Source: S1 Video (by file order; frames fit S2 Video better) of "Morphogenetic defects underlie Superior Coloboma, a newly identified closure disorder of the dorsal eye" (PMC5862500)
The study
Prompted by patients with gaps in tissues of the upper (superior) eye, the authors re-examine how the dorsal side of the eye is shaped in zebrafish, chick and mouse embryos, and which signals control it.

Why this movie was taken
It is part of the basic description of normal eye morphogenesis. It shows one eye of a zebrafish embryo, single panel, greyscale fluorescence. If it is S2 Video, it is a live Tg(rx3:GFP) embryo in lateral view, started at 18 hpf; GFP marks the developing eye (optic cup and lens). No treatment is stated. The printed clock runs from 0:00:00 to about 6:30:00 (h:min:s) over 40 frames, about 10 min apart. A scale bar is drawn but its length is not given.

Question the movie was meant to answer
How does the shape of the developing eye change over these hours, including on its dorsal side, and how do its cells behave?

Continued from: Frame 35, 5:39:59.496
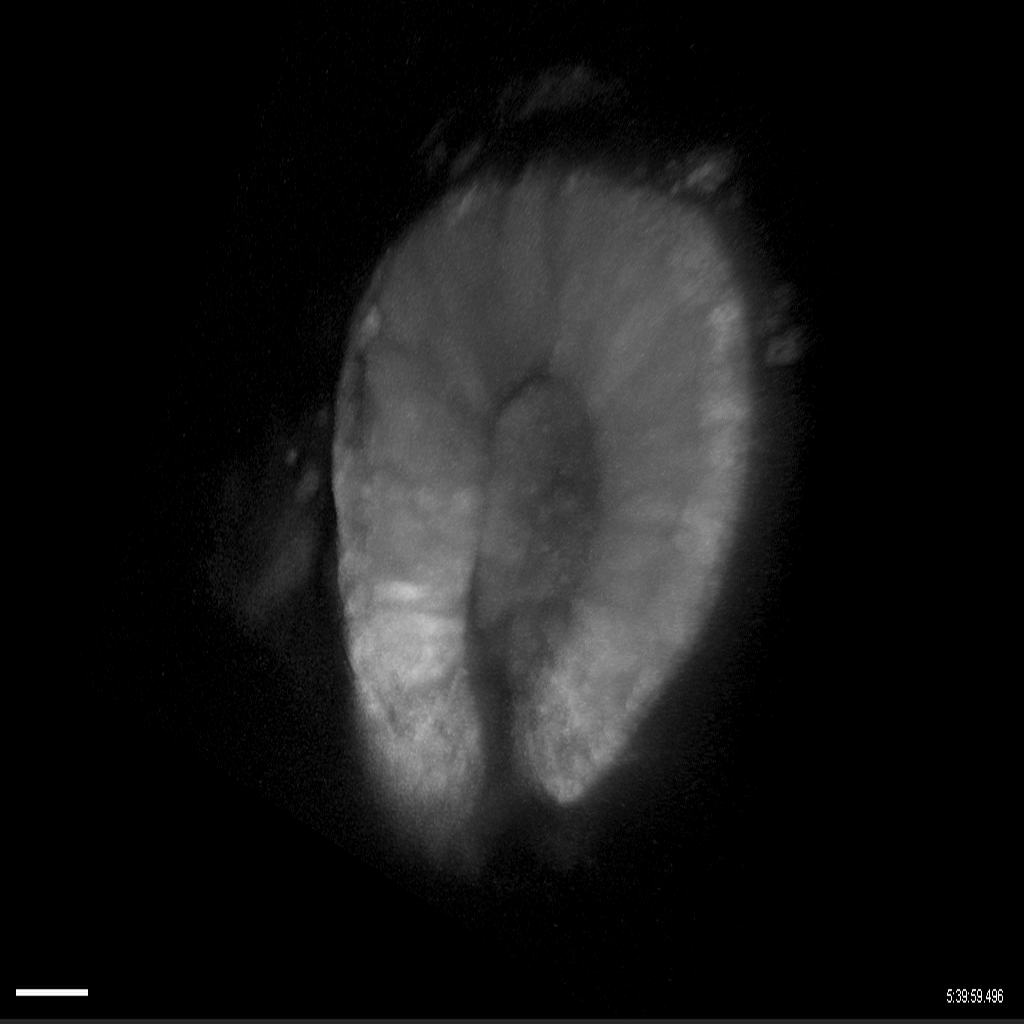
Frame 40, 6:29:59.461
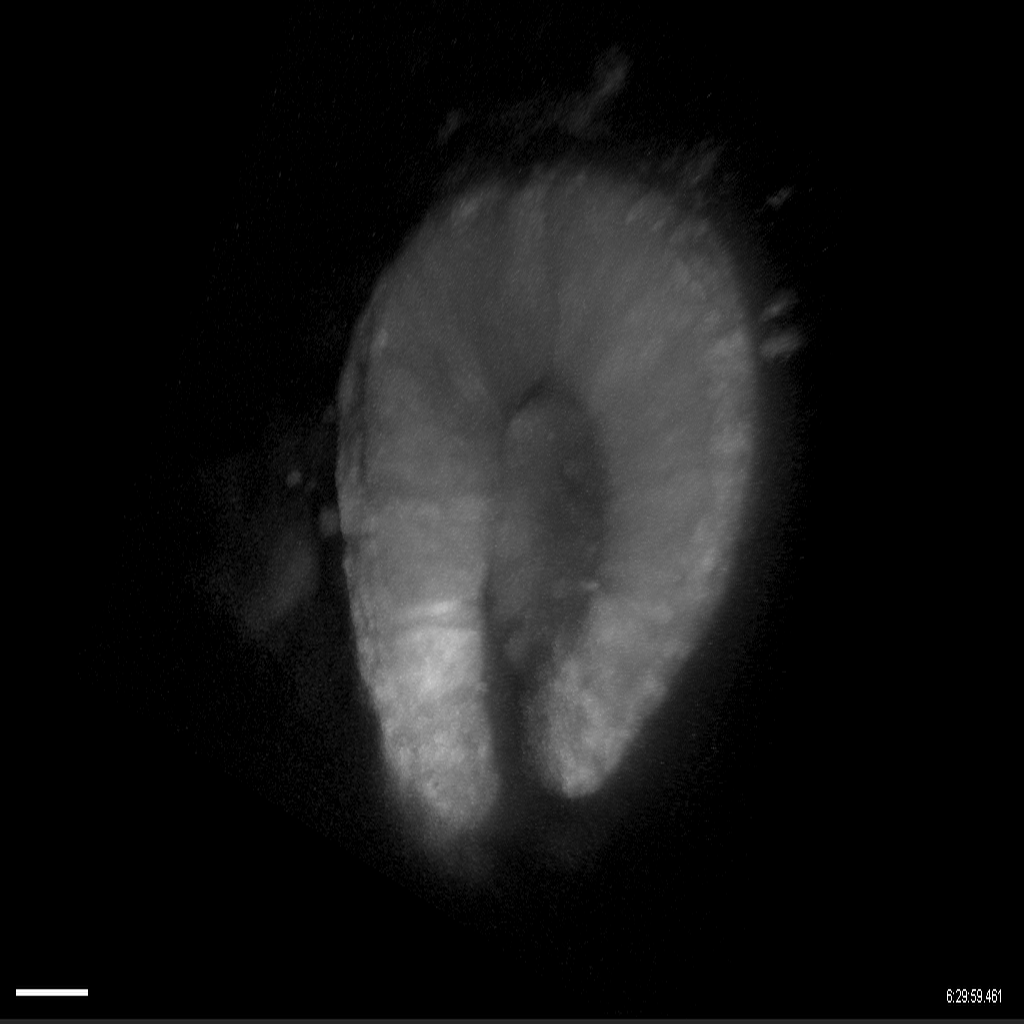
The eye is now mostly holding its cup shape: the retinal horseshoe keeps its overall size, its wall stays in radial order, and the fissure remains open. Its two lips shift slightly together without narrowing the channel further. The flank-side lip gains a crisper, blunter tip as its hazy extension fades, probably through compaction of the margin, although a small depth change could do the same.

The edge closing the central body ventrally blurs after about 6:00, and its ventral end now tapers toward the channel. Lens remains likely, but my closed oval was overstated. The thin outer sheet separates along more of the flank across a narrow slit, so the shortening I described did not last; outer-layer cells are probably flattening over the retina.

Dorsally, the radial lines keep roughly the same faint contrast and no gap opens, so a continuous epithelium or a shallow groove both remain possible in this view. The line from the old notch is weak but has not vanished. Outside the eye, one labelled cell or small group elongates outward from about 6:10, consistent with motile cells.

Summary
The zebrafish eye becomes a cup as a progenitor sheet bends around the lens and gathers around its rim, leaving a ventral gap. Known drivers elsewhere are basal constriction and rim movement (PMC5380436, PMC4337729); neither was resolved here. Most rounding is early: from 0:00 to 1:30 the eye shortens by about 6% and broadens by 6-9%, taking its length from about 1.85 to 1.6 times its width, a ratio it then keeps. The broad end goes on filling out until about 4:00, ending a quarter or more wider. Centrally, one bright cell moves away from the broad end until about 1:50, stretching and rounding without a visible division. From 2:30 a groove outlines a central body, probably the lens. By 4:00 the slits at the tapered end have merged into a channel, very probably the choroid fissure, which would make the broad end dorsal. By 4:50 the retina is a horseshoe, and cells in the flank-side lobe have aligned across its wall. A thin outer sheet, perhaps future pigmented epithelium, lifts off that flank from about 3:30. From 4:50 to 6:30 overall shape holds, the lips become cleaner, and the fissure stays open.

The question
The movie answers partly. It clearly shows an elongated body becoming a rounder cup with one deep opening (0:00, 1:30 and 4:49), while the wall stays an ordered epithelium (6:29). The dorsal answer is weaker. The probable dorsal end broadens and forms a radial fan with no open gap, but dark radial lines cross it. One lies near the broad end throughout. Another runs inward from the early flank notch, meets the central groove by about 3:10, and is weak but present at 6:29. Other eyes of this line at 22-24 hpf have a narrow dorsal furrow between outer surface and lens, so either line could be that furrow, or just a cell border. Orientation is inferred, only one cell was followed, and no signal was tested.

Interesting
1. The flank notch softens, sharpens to a step by 1:30, and flattens by 4:00, but its inward dark line outlasts it and fades slowly. Nasal and temporal retina form by separate flows divided by static dorsal and ventral poles (PMC4337729), so two such territories may meet there. I am fairly sure of the boundary, unsure of its identity. Membrane-labelled 3D imaging, laminin staining and photoconversion on each side, with dorsal, nasal and temporal markers, would test this.

2. The flank-side ventral lobe reorganises from a hazy margin into ordered, brighter epithelium between 3:10 and 6:30, later than the opposite wall. Fissure margins differ in source: temporal from rim flow, nasal partly from the optic stalk (PMC6395882), so cells may arrive there later. The ordering is fairly secure, but the brightness could reflect uneven illumination or inherited GFP. Tracking nuclei on both sides, with a second ubiquitous marker, would separate these.

3. Labelled cells outside the eye change shape and position throughout, and other eyes of this line also have some. They could be migrating periocular cells with unexpected reporter expression, or cells that left the eye field. Movement is likely, origin unknown. A sox10 reporter cross and photoconverted eye-field cells would distinguish them.

